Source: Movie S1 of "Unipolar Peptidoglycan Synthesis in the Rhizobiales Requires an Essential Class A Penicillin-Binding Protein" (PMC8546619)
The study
The authors delete or deplete the penicillin-binding proteins (PBPs), enzymes that build the peptidoglycan cell wall, in the rod-shaped plant pathogen Agrobacterium tumefaciens, which elongates from one pole, and test what each contributes to growth and division.

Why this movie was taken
It belongs to the part on the two class B PBPs, PBP3a and PBP3b, which are predicted to have only cross-linking (transpeptidase) activity. The strain has the pbp3b gene deleted, and its only copy of pbp3a is switched on by the inducer IPTG. Cells were kept without IPTG in liquid culture for 4 h to start depleting PBP3a, then spotted on a 1% agar pad of ATGN minimal medium. It is a single-panel differential interference contrast (DIC) movie with no fluorescent marker; grey shading shows relief, not a reporter. One frame every 10 min, 112 frames. No clock or scale bar is visible in the first and last frames.

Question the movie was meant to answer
How do cells without PBP3b grow, divide and keep their shape as PBP3a is depleted?

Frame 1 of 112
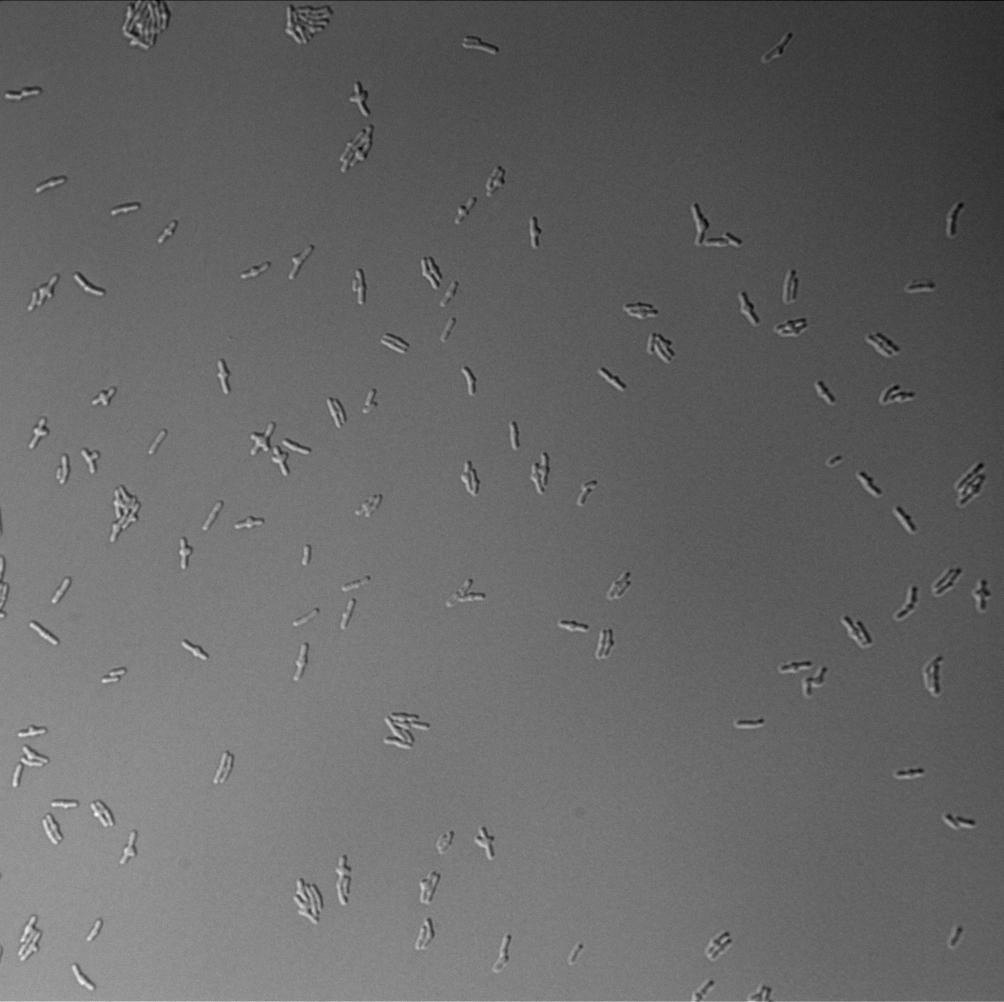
Agrobacterium tumefaciens normally builds its rod by adding peptidoglycan at one pole, the new pole. Late in the cell cycle, wall synthesis shifts to midcell, where FtsZ gathers the division machinery and a septum splits the cell into two daughters, each with a fresh growing pole. In other bacteria, class B PBPs of the PBP3 (FtsI) type cross-link the glycan strands made at the septum by a partner polymerase, FtsW. These cells lack PBP3b, and without IPTG they can no longer make new PBP3a, so only protein already present, diluted at each division, can do this job. The movie tests whether growth, division and shape survive its loss.

After 4 h without inducer, the population is already mixed. Some cells are still smooth, straight rods, some lying in side-by-side pairs or small clusters. Many others have a swelling near midcell with narrower arms on either side, and several look cross- or Y-shaped, as if branching there, though in DIC a short neighbour lying across a rod could mimic this. The bulges probably mark sites where the division machinery still directs wall synthesis but cannot complete a septum, while the normal width of the arms suggests that polar elongation has so far been largely spared.

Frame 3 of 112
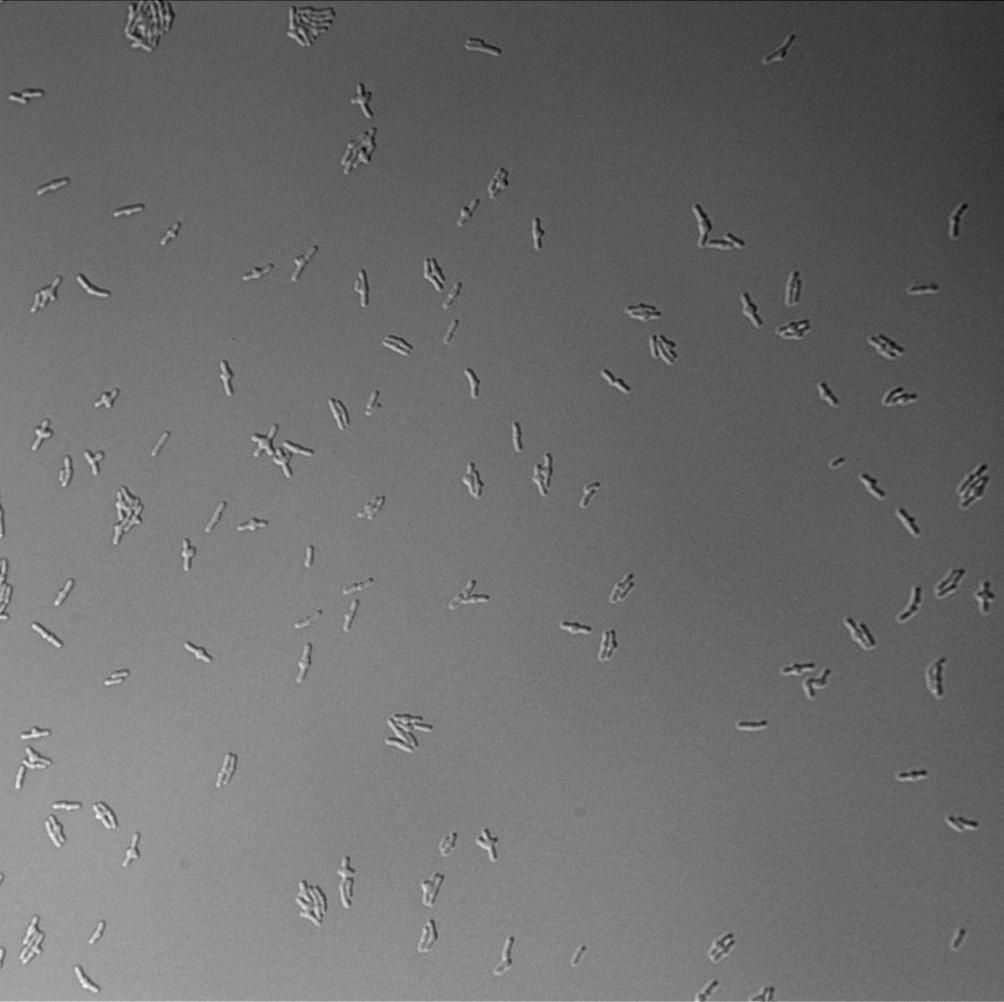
Over these 20 minutes the cells mostly keep their shapes, but a few rods begin to change at their division sites. One fairly straight rod right of centre now has a more distinct knob at midcell, and a gently curved cell near the right edge is slightly thicker at its middle. Both changes are small. They could be wall material inserted at midcell without being shaped into a closing septum, because too little PBP3-type cross-linking remains there, or a division site about to kink as two halves come apart; the two cannot yet be told apart.

Near the upper left edge, two offset rods joined near their ends now overlap more as they slide alongside each other, so they are probably sisters separating after a division that had finished or nearly finished. Cells already bulged or cross-shaped neither split nor burst. Elongation is hard to detect, as expected if doubling takes hours; whether that matches wild type cannot be judged without a control.

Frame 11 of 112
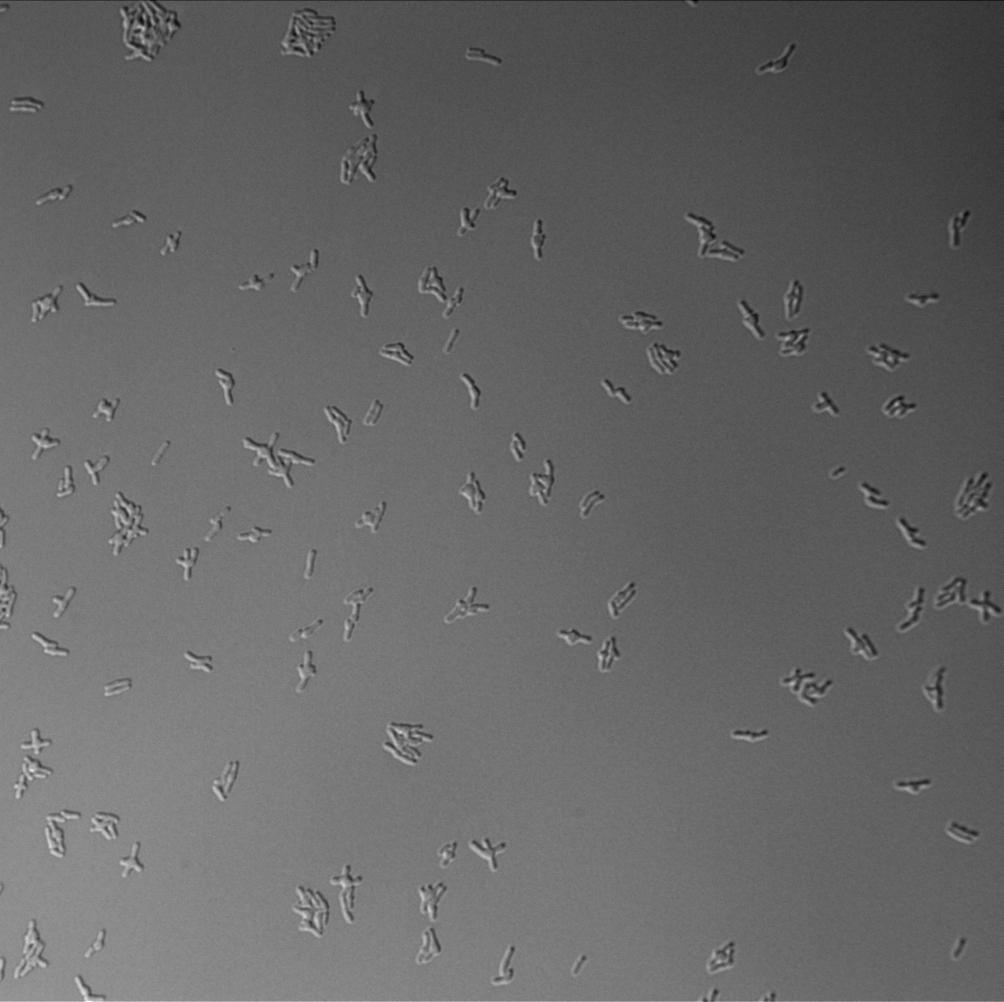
Over these 80 minutes the blocked division sites turn into growth sites. Several bulged cells push side arms out of midcell: at lower left, two with stubby shoulders are now clear four-armed crosses, and a nearly smooth rod near the left edge has grown a side bud. Because the arms arise from single cells in place, most are real branches rather than crossing neighbours. Probably the midcell machinery keeps adding wall but cannot close a septum, and the wall there takes on pole-like growth, giving new tips without separate daughters. The same course is known when A. tumefaciens loses FtsA or FtsW: growth keeps returning to midcell and new poles form there [PMC8416486].

Division has not stopped everywhere. Several rods become offset or side-by-side pairs, including one near the left edge that kinks and then slides past itself and the knobbed rod right of centre, whose two halves are now offset, so residual PBP3a, or another enzyme, probably still completes some septa. The kinked cell near the right edge shows two overlapping halves too, but DIC cannot show whether they are separate. A few small, smooth rods barely change, and I see no clear mass lysis.

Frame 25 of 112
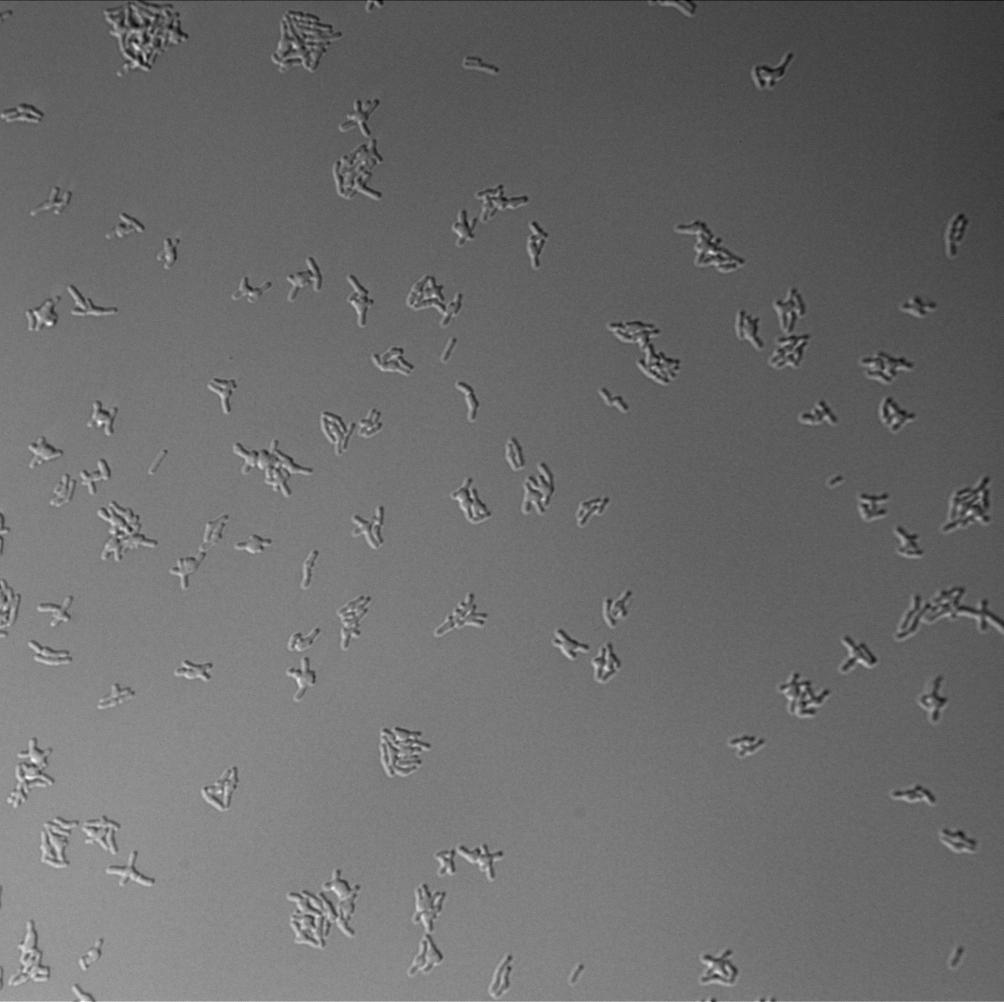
Over these 140 minutes, blocked cells keep making wall, both in their new branches and increasingly at the junctions. In the four-armed cross at lower left the two arms that sprouted from midcell grow long, while the two halves of the original rod keep about the same length; the cross near the right edge behaves alike, and one of its new arms reaches the neighbouring cluster. The outgrowths, not the old ends, have therefore become the growing parts. These arms stay about rod width, so a cylinder is still shaped without PBP3b and with PBP3a running down. Without a wall label, new material could enter at the tips or near the junction and push the arms outward.

The junctions do not hold their shape as well. Several branched cells, including a Y-shaped cell at left and the cross above the bottom cluster, round up into bulbs where their arms meet. Probably the division machinery still drives wall insertion there, but poor cross-linking lets turgor spread the wall outward.

New cells also join the failing group. A smooth rod left of centre thickens at midcell, and some side-by-side pairs gain side bumps, as expected if inherited PBP3a is running out. A few short rods stay inert, probably dormant or dead. I see no clear lysis, so the bulged walls still hold.

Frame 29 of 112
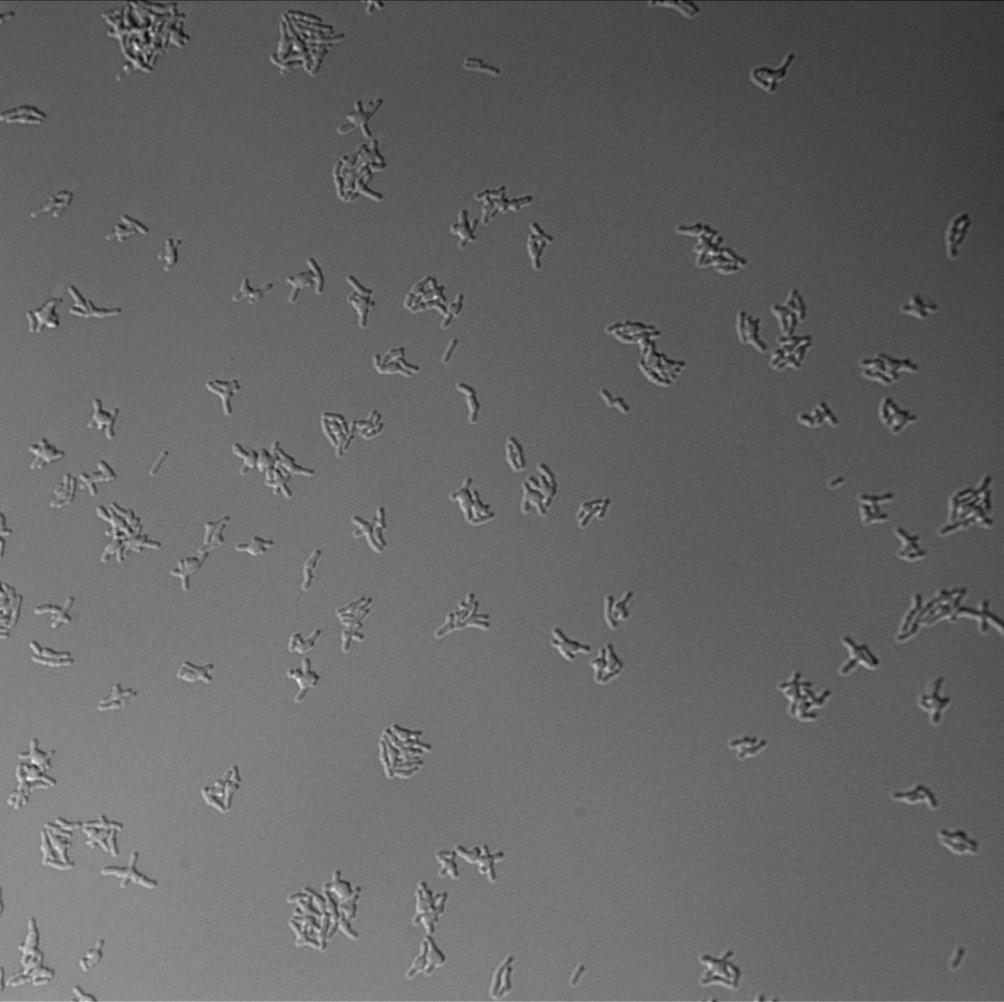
Over these 40 minutes the blocked cells continue slow growth without resolving into daughters. In the four-armed cross at lower left, the two arms born at midcell extend farther apart at rod width, reaching about three times their span when the cross first became clear, whereas the two halves of the original rod still hardly change. Growth within one cell has thus moved from the old rod axis to its ectopic branches, as expected if the blocked division site has given rise to new growth poles.

Some junctions may also keep widening. In the small X-shaped cell left of lower centre, one arm shifts abruptly against its neighbour between two frames and the body below it looks broader. Turgor on poorly cross-linked wall could widen it, but the sudden shift is more like an arm pivoting. Two neighbouring clusters left of centre grow into contact, so biomass still rises despite impaired division.

I see no convincing new separation of a branched cell and no clear lysis. A branched cell near the left edge looks more compact, but a tilt or slight focus change could explain that. The small inert rods remain unchanged.

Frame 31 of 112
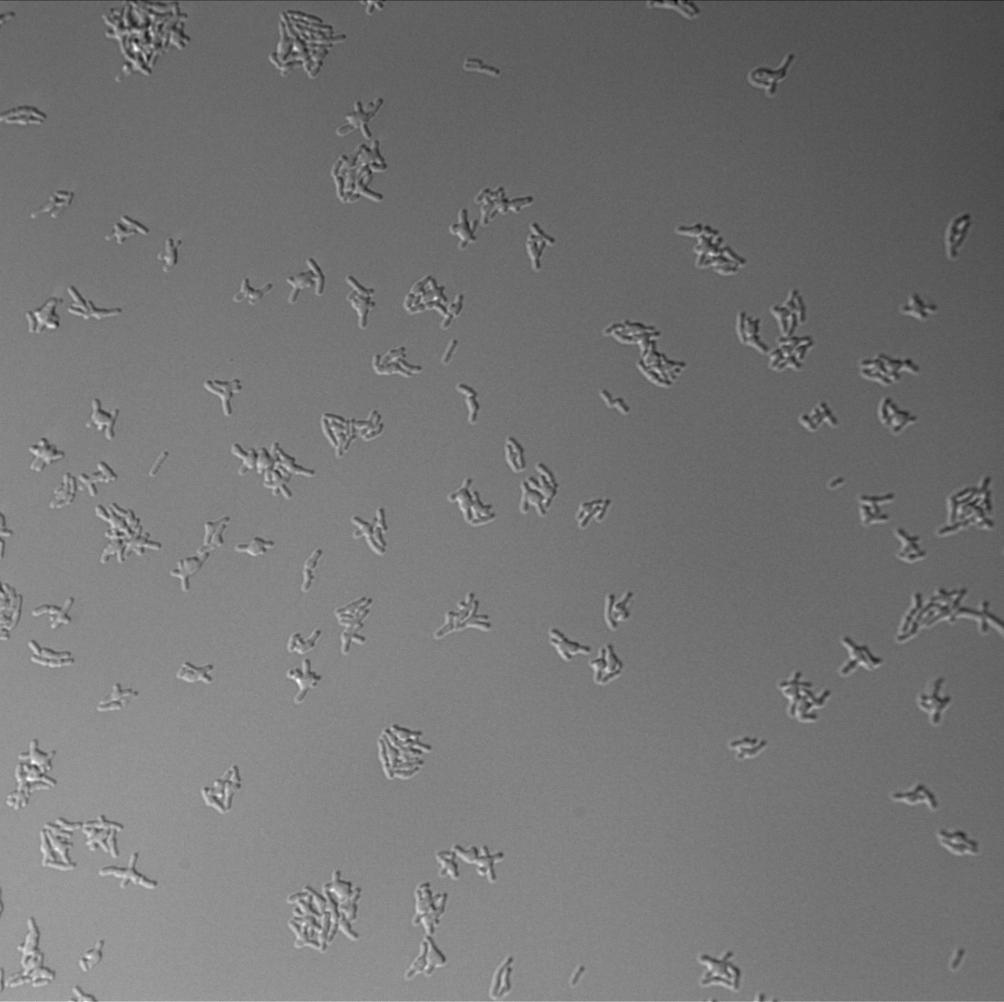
The blocked cells keep adding wall slowly, and over these 20 minutes none visibly resolves its branches into separate daughters. In the cross at right, below the large arc-shaped cluster, one arm reaches slightly farther out at about rod width. The neighbouring clusters left of centre press more closely together, so biomass is still rising. Such small gains fit the population's pace at this stage: the area covered by cells doubles in about five hours, so 20 minutes should add only some 5%.

The bulbous cell near the upper right looks slightly fuller, with a more distinct stub below its swollen body, though this is close to the limit of what DIC can resolve. If real, it fits continued wall insertion at a failed division site, with turgor widening a probably under-cross-linked wall. Swollen junctions elsewhere hold their shape and I see no clear lysis, so even this misshapen wall still bears the load. The small smooth rods remain inert.

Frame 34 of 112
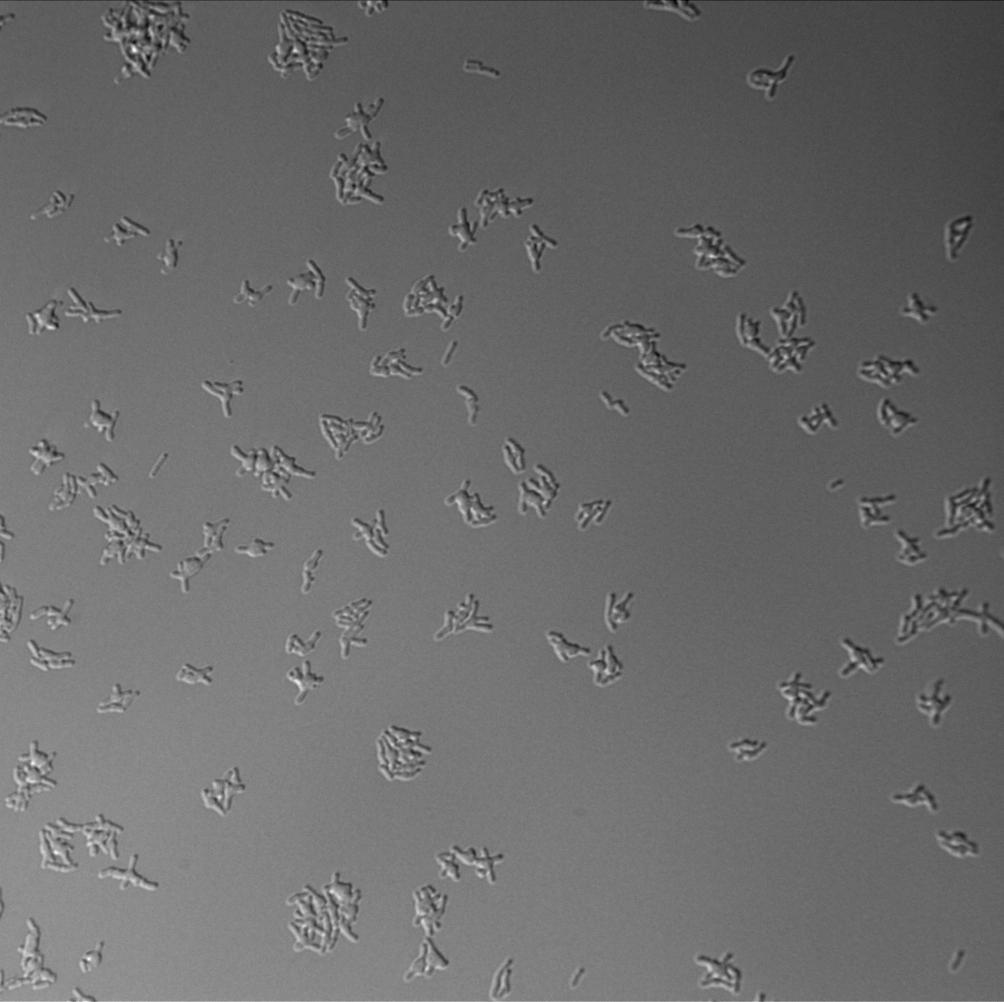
Blocked cells keep growing from their branches, and a first cell seems to leak. Just above centre, half of a curved rod loses about 40% of its relief within 10 minutes and stays pale while its other half keeps most of it. Loss of cytoplasm from one half only would mean that a septum, or at least a seal, separates the two, so this is probably one sister lysing beside a living one; DIC cannot exclude a local tilt.

In the compact group near the upper right edge, slender rods that lay side by side over these 30 minutes bow apart and leave a triangular gap between them, with both ends still in contact. That looks more like attached rods buckling as they elongate against each other than like a completed division. In the small cluster at lower left centre, a knob on the upper part lengthens sideways into a new arm of about rod width, so a blocked cell has started another outgrowth.

The small single cell near the bottom left corner already has a swollen body with one arm above and short arms below, and scarcely changes. Most established crosses and Y-shaped cells barely change either, as expected at this slow pace.

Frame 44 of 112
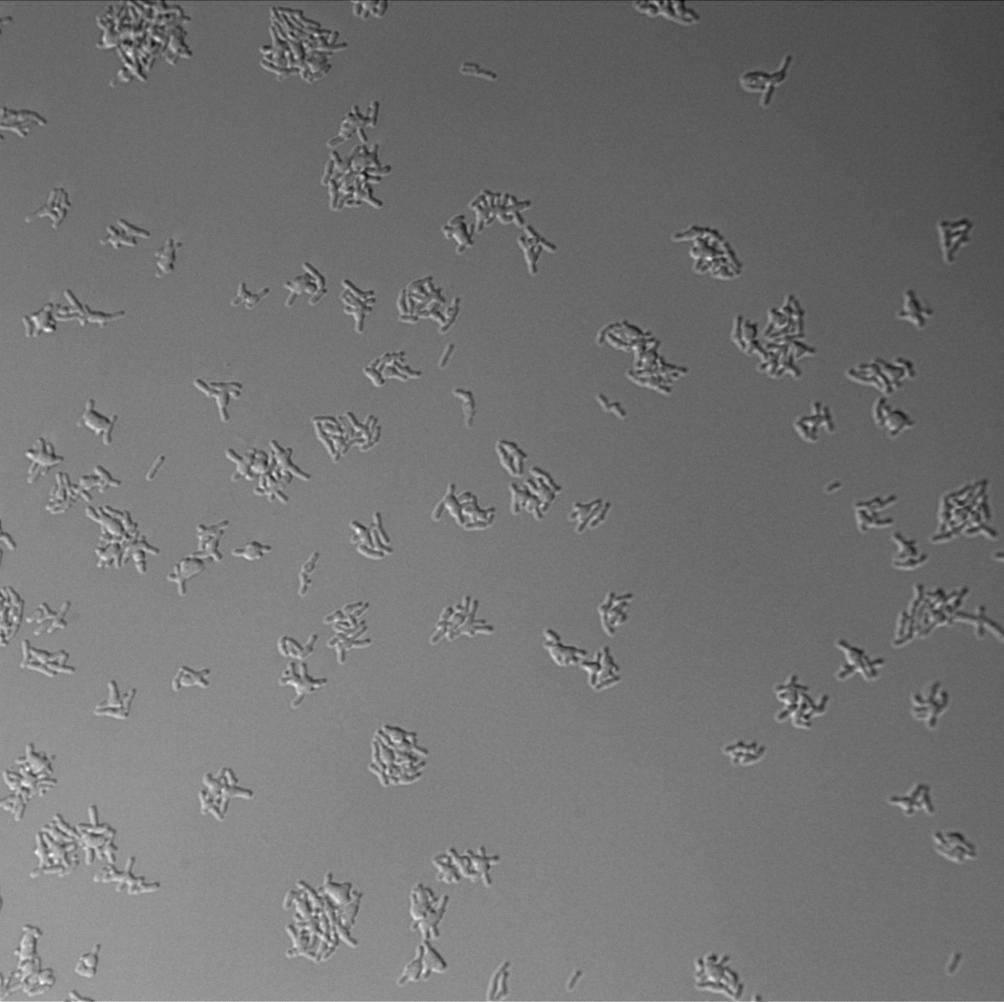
Over these 100 minutes growth continues while division and shape control weaken further, and blocked cells pile up more ends per cell. The long four-armed cross at lower left becomes knobbly along one half with new side stubs, and the many-armed cell above it turns into a star with a long, rod-width arm. New division sites probably keep forming within undivided cells, and each one that fails can start another outgrowth.

Junctions also keep swelling. A cell at left and one below the cluster near the right edge fill out, as expected if turgor stretches under-cross-linked wall. The single cell near the bottom left corner stays swollen at its junction, and its lower arms lengthen and curve toward each other.

In the bowed group near the upper right edge, the rods stay joined around their widening gap and sprout new side arms instead of coming apart. In the group below it, one cell rotates away from its neighbour early in the interval and a gap opens between them, so some contacts still let go. Neighbouring clusters merge, the inert rods stay unchanged, and the faded half-rod above centre does not recover, but I see no further clear lysis.

